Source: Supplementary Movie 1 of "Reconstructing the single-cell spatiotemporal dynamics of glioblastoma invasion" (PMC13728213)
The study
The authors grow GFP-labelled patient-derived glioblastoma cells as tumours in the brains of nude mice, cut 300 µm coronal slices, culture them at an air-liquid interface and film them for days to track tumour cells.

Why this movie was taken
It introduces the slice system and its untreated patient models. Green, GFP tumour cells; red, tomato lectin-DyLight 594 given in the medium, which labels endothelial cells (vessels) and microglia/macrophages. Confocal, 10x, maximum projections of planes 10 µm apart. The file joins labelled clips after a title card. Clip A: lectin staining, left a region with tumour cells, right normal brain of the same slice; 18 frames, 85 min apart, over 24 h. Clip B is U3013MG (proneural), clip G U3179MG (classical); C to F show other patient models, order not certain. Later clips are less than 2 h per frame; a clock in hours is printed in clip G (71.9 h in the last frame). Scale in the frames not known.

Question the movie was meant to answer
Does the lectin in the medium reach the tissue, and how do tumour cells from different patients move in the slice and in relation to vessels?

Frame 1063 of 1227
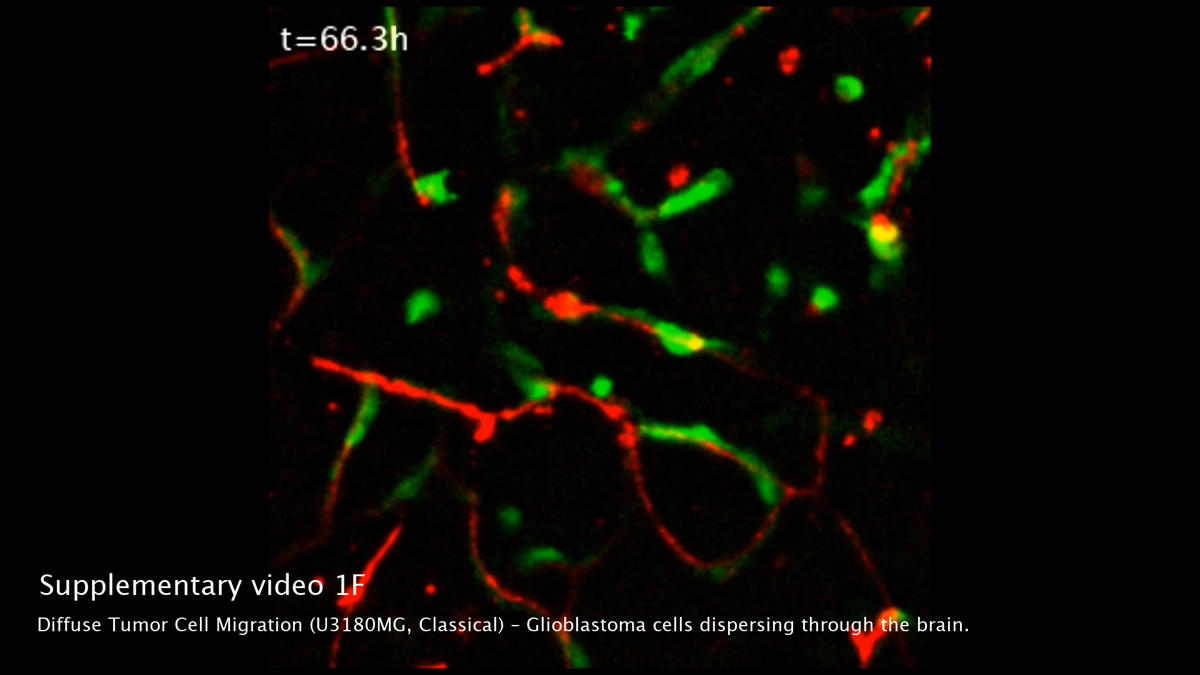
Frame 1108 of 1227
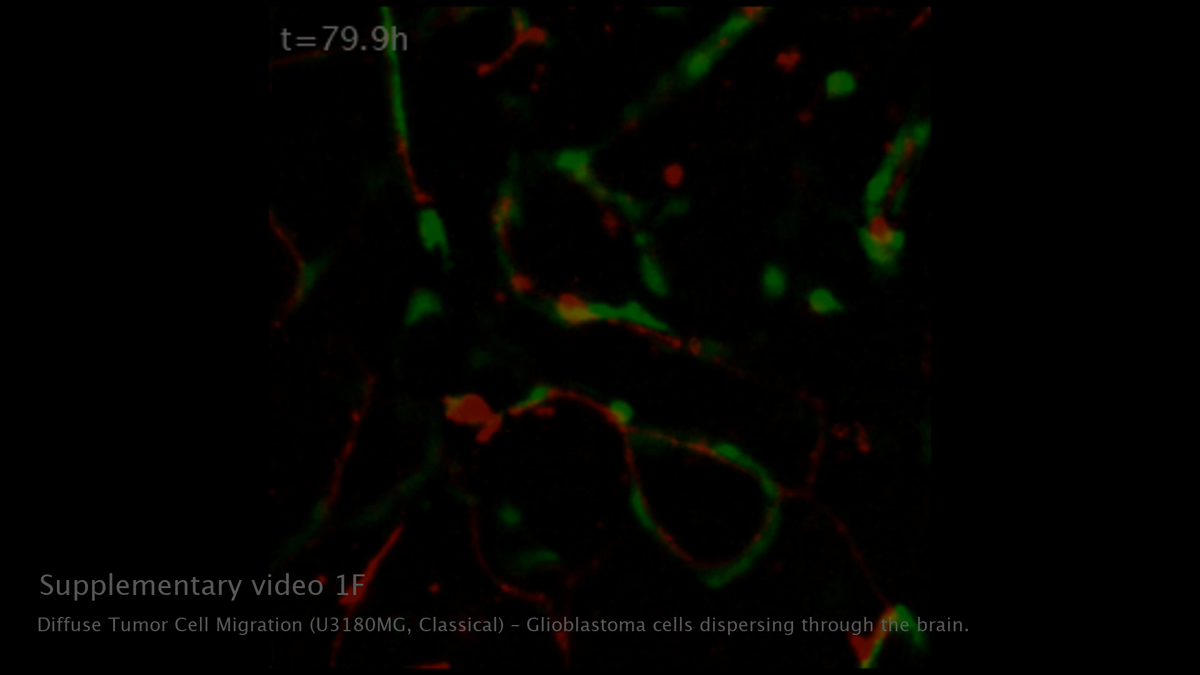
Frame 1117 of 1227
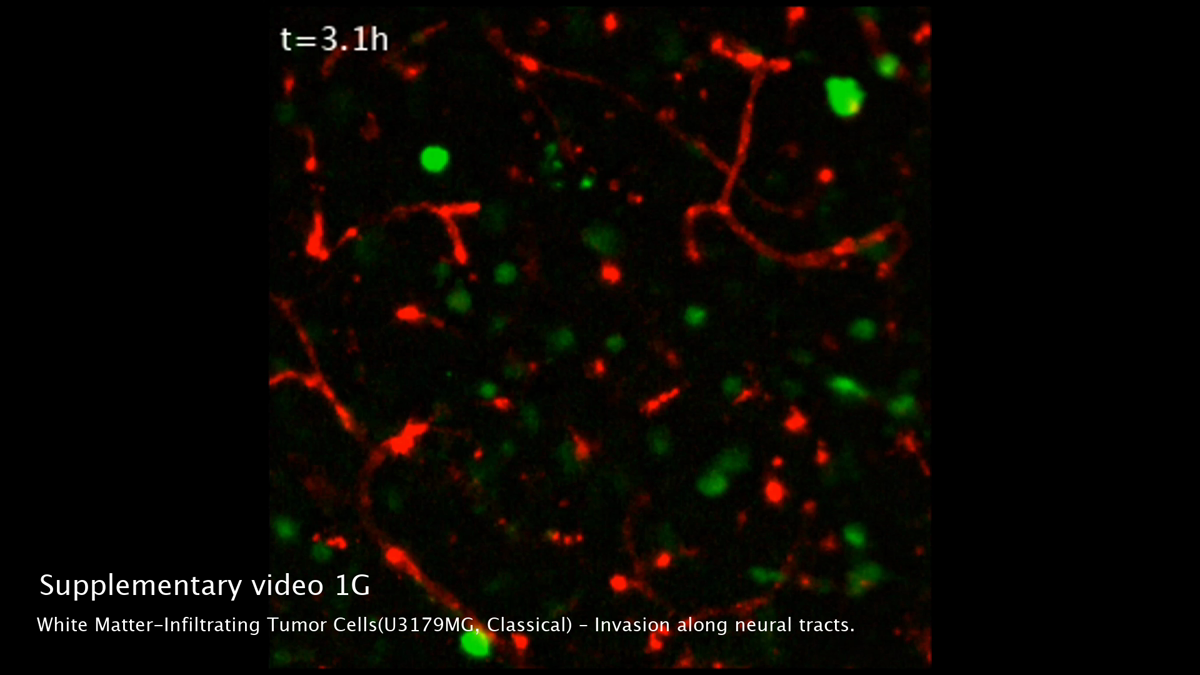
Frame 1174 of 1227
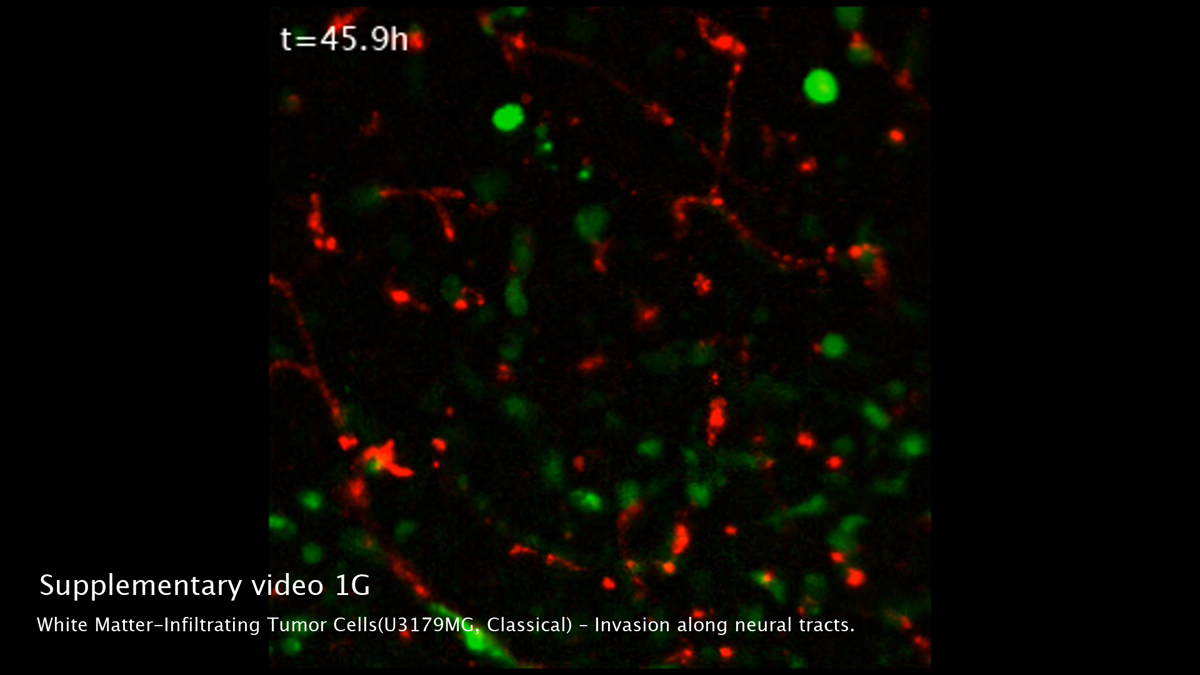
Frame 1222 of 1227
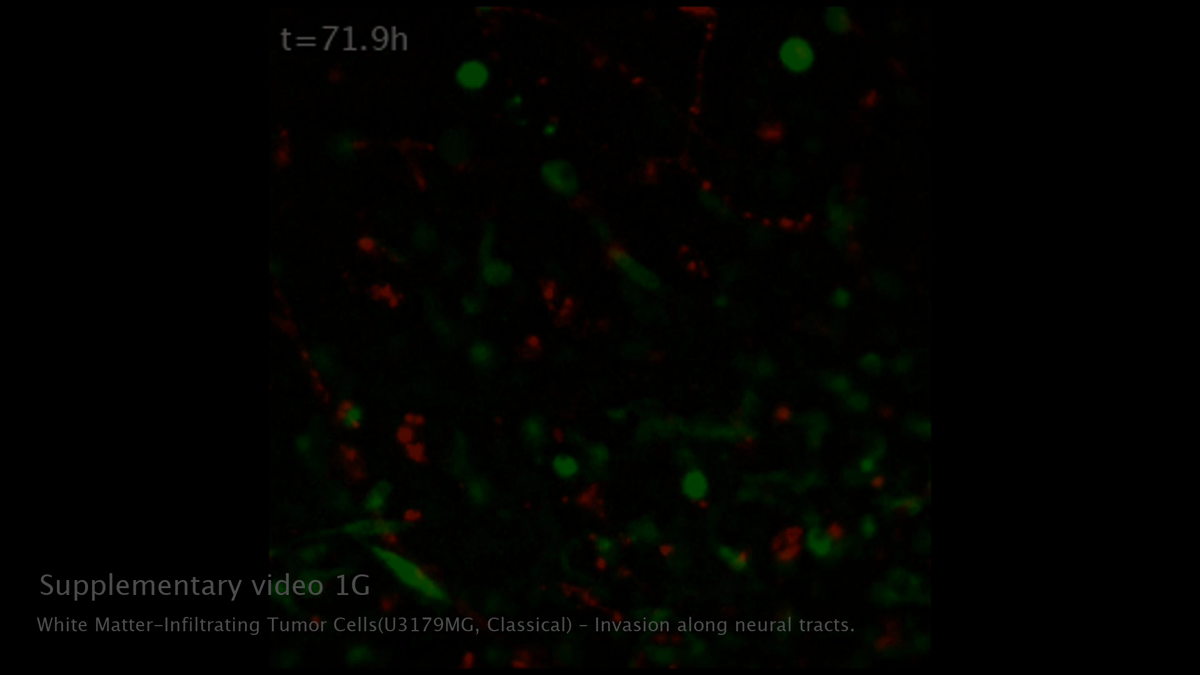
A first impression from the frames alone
A long vessel collapses into a clump within about two hours. Seen: the vessel is straight at 66.3 h, slips at its far end by 71.4 h and is a lectin-positive clump at the fork by 73.1 h. Gradual staining loss cannot explain the shortening. Inference: elastic or contractile recoil after rupture or loss of anchorage, implying that vessels in the slice carry tension.

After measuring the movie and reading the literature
One brain vessel end suddenly collapses into clump
In one living mouse brain slice carrying human glioblastoma, the free end of one vessel crept inward for hours and then bunched up into a lump within about two hours, which shows that this segment was mechanically shortened, though what pulled it is not known.

This rests on one event in one vessel. The tests that would name its cause (depth stacks, faster imaging, laser cuts, pericyte and actin stains, a matched tumour-free recording) do not exist in this material.

In clip F, U3180MG glioblastoma cells move through striatum among lectin-labelled vessels. One thick vessel ends bluntly at the left from the first frame, perhaps cut at slicing (inference). Its tip creeps inward by about 22 px up to 71.4 h, jumps 92 px by 73.1 h, and ends about 10 px further in, as a broad clump at the fork, while nearby tissue is stable to about 0.4 px. Fading, drift and splicing cannot give this. A depth change is unlikely because the remnant widens, but it is not excluded: red in the area falls by about a quarter.

The first reader inferred recoil after rupture or loss of anchorage, and so vessels under tension. Mechanical shortening is well supported for this one segment. A rupture is not seen; loss of anchorage is plausible. I add a rival: green streaks on the trunk and a green rim round the clump suggest that a tumour cell was attached and may have pulled. The numbers do not settle this. Mean green rises from 25.6 to 42.2, but summed green in the trunk mask is about 60,000-70,000 before and after, and about 65,000 at the start, when no tumour cell is visible there; bleed-through from saturated red could supply much of it. A second tumour cell leaves the left crossing near 70.5 h, but after the creep had begun. I therefore give recoil or vessel contraction about 40% and tumour-cell traction about 35%.

No clear repeat was found in five other movies, one of which was not scanned and several hits in others not inspected. The other U3180MG vessel clip, 3E, gave no hits, and its vessels hold their shape with tumour cells on them. So general tension in slice vessels is not supported.

The paper reports vessel retraction in other models and an undisturbed network in U3180MG; its U3180MG length curve dips late to about 90%, with no significant effect in its own test. This clip is a local exception, not a refutation. Main-figure images were not available to open. Glioblastoma cells bending and agglomerating slice vessels within 30 minutes are already published (PMC4102477). What remains new is the end-on collapse of one free-ended vessel, cause unknown.

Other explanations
Passive elastic recoil or pericyte/endothelial contraction after loss of anchorage, with any tumour cell carried along: about 40%. For: fast last step, straight trunk beforehand, bunching at the anchored end. Against: the end was already free at the start, no rupture is seen, and hours of creep precede the step (a slowly failing tissue bond would allow this).
Movement out of the imaged depth, or tilt: about 10%. For: maximum projection, no z data, red in the box falls by about a quarter. Against: the remnant widens and neighbours are unchanged.
Lectin-positive microglia/macrophage removing the vessel or forming the clump: about 10%. For: such cells are present, and in clip E they gather at a vessel that loses its upper part. Against: none is seen reaching the trunk in clip F; one small round red object nears the side vessel only.
Fading, drift, splice or display change: under 5%.

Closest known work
Nearest opened: PMC4102477 (Glioblastoma: A Pathogenic Crosstalk between Tumor Cells and Pericytes, 2014; passages read). Same: live brain slices, human glioblastoma cells, straight vessel segments up to about 60-70 µm turned into hairpin bends, a bend formed in 30 min, vessels pulled into grafts and agglomerated. Differs: cells seeded on slices; bending by identified protrusions; no axial collapse of a free-ended vessel in the passages read. Left as new: only the geometry (end-on bunching after creep), n=1, cause unknown.
PMC13728213 (source, opened): vessel retraction and length loss in other models; says U3180MG spares the network.
PMC12848307 (endothelial actomyosin tension), PMC7012982 and PMC5709745 (glioma vessels): search openings only, not opened.

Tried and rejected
Drift, splice and fading: rejected. Rupture of the left end as trigger: not seen. Lectin conservation: untestable, red saturated. Green total as proof of a tumour cell: fails, since it is no higher than the tumour-free start by more than about a tenth. Departure of the crossing GFP cell as start of the creep: rejected by timing, though it may bear on the final step. Fixed-axis kymograph for uniform compression: uninformative in the middle, where the trunk bows off the axis, and its green peak comes from the crossing cell, not the trunk. Automated search for repeats: many false positives, many hits uninspected. Literature queries on slice vessel regression, severed-vessel recoil and co-option gave no direct match.

